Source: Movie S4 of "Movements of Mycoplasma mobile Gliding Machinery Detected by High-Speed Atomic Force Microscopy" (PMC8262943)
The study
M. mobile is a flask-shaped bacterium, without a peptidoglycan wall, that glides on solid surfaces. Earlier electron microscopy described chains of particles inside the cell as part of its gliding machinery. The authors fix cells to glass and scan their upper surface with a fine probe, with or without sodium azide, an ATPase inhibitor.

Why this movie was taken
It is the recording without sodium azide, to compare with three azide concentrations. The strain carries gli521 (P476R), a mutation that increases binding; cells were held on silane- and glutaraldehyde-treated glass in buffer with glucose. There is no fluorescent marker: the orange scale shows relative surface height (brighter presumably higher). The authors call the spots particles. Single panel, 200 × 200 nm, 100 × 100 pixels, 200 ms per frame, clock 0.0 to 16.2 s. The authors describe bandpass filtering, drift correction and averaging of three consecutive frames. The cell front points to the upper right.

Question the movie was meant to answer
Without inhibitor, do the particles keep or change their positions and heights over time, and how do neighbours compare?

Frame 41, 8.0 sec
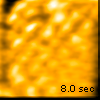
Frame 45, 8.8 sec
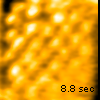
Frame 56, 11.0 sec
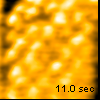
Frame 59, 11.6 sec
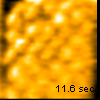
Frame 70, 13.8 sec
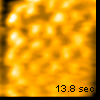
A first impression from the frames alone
Height peak appears to pass from rear to front along three units of one row. Seen: the rearmost unit stands out at 10.6-11.0 s, while the front unit is weak. The middle unit is brightest at 11.4-11.6 s. Middle and front are both tall at 12.0-12.4 s, and the front unit dominates by 12.8 s as the middle one lowers. All three are lower by 13.4 s. By eye the units are roughly 30 and 38 nm apart, so the peak moves about 70 nm in about 2 s. The notes describe only the final linked ridge, not this order. Inference: neighbours in one chain may switch in sequence, through mechanical or conformational coupling. It is a single instance picked after the fact. The front unit was also tall at 10.0 s before the sequence began, so chance overlap of independent switching remains plausible.

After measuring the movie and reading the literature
Apparent height wave along bacterial motor chain: chance
Three neighbouring motor particles under the skin of one gliding bacterium do reach their highest points one after another in one two-second stretch, but most time-shuffled versions of the same three traces contain that order too, and no excess of such sequences was found in this recording or in three inhibitor recordings.

Mycoplasma mobile carries chains of twin ATPase motors beneath its membrane, and the probe sees them as bumps about 30 nm apart. The question is whether bumps in one row rise in turn, as if activity were handed from motor to motor. One test is missing from the start: the azide-free movie exists only after three-frame averaging, so unaveraged heights could not be traced.

The order of the maxima exists in the pixels, once. With colour converted back to height index, rear, middle and front units peak at 11.0, 11.8 and 13.0 s. The picture of one peak travelling does not hold. Through the rear unit's peak it stays lower than the middle one. The middle unit sits on a two-second plateau. The front unit was as tall at 9.8-10.4 s, dipped, and regained 249 levels in the same frame as the middle maximum; its later maximum is four levels higher. With a fixed window the front maximum moves to 11.8 s. Drift, repeated frames and saturation do not explain the pattern.

Nor does the order need a cause. When the three traces are shifted independently in time, 69-78% of shuffles contain at least one such ordered window with maxima inside it. Over the twelve row triples there were 19 forward and 17 backward windows of 375, against about 29 and 27 by chance, and 38 forward and 36 backward peak sequences against 42±4. Filtered correlations between row neighbours were indistinguishable from zero. None of three azide movies shows an excess.

Some measurements lean the other way. Unfiltered traces gave a borderline forward asymmetry along rows (p=0.05), and this triple's ordered windows are all forward, 7 to 0 (P=0.11). The asymmetry disappeared with fixed windows or slow-change removal and was matched across rows.

The negative result has a limit. Added synthetic waves of 2.5 standard deviations were always detected when there were 16, in 78% of trials with 8 and 35% with 4; weaker waves were found less often. A rare or weak wave remains possible. Each condition is one recording.

The source paper does not describe or plot this sequence in its text or in any of its six figures and two supplements viewed. It reports mostly independent movement, which agrees. Later structural work suggests motors may cooperate through the linker GliD, and domino-like propagation has been seen by the same microscopy in streptolysin O, so the idea is reasonable. What is seen is one ordered set of maxima; coupling is untested mechanism. The best reading is chance overlap, selected after the fact.

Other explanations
1. Rare real sequential coupling along a chain. For: units share a chain; structural work proposes GliD-mediated linkage and possible cooperation; borderline raw asymmetry. Against: no excess, no preferred direction across 12 triples, front unit tall beforehand, middle unit a plateau. About 4%. 
2. Processing or scanning effect as sole cause. Three-frame averaging lengthens fluctuations (autocorrelation 0.84, 0.62, 0.40 at lags 1-3) and helps chance ordering. Bottom-to-top scanning samples the rear unit first, but 25 of 100 lines is at most about 50 ms against lags of 0.8-1.2 s (scan direction; arithmetic). About 4%. 
3. Drift or slow tilt under the probe. Drift residual 0.3 px or less in the interval; slow changes exist (rear unit falls to 139 near 7.7 s and recovers). About 2%.

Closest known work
Nearest: PMC8262943 (opened; the source): same particles and movie; mostly independent 8-9 nm sideways and 2 nm inward moves, no sequence along a chain. My result agrees with its independence statement; what is added is only a lagged-height test with a null outcome. 
PMC11864180 (passages opened): cryo-EM of the twin motor; proposes that GliD linkage may let motors cooperate and transfer force; no observed travelling sequence in the passages read. 
PMC8406192 (passages opened): chain and dimer structure; suggests dimerization may give cooperativity. 
PMC6935860 (passages opened): particle intervals about 5% longer with ATP analogues; says cooperativity between units remains to be traced. 
PMC9884259 (passages opened): streptolysin O, domino-like propagation between subunits seen directly by HS-AFM; same kind of claim, but a large height transition in many oligomers, unlike this single small case.

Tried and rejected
Local-maximum and fixed-window traces; lagged correlations along and across rows in four movies with circular-shift nulls; high-passed correlations, ordered-peak counts and injected synthetic waves; sliding-window order of maxima in this triple with edge maxima allowed, then repeated with interior maxima only, for this triple and all 12, because edge maxima inflated the shuffle rate from about 70-78% to about 95%; grey-level peak sequences with 0.4-1.6 s gaps. Borderline raw asymmetry was not accepted because it vanished with fixed windows or high-pass filtering and was matched across rows. S3 gives unaveraged images only for the 15.4 mM cell; only their autocorrelation was examined.

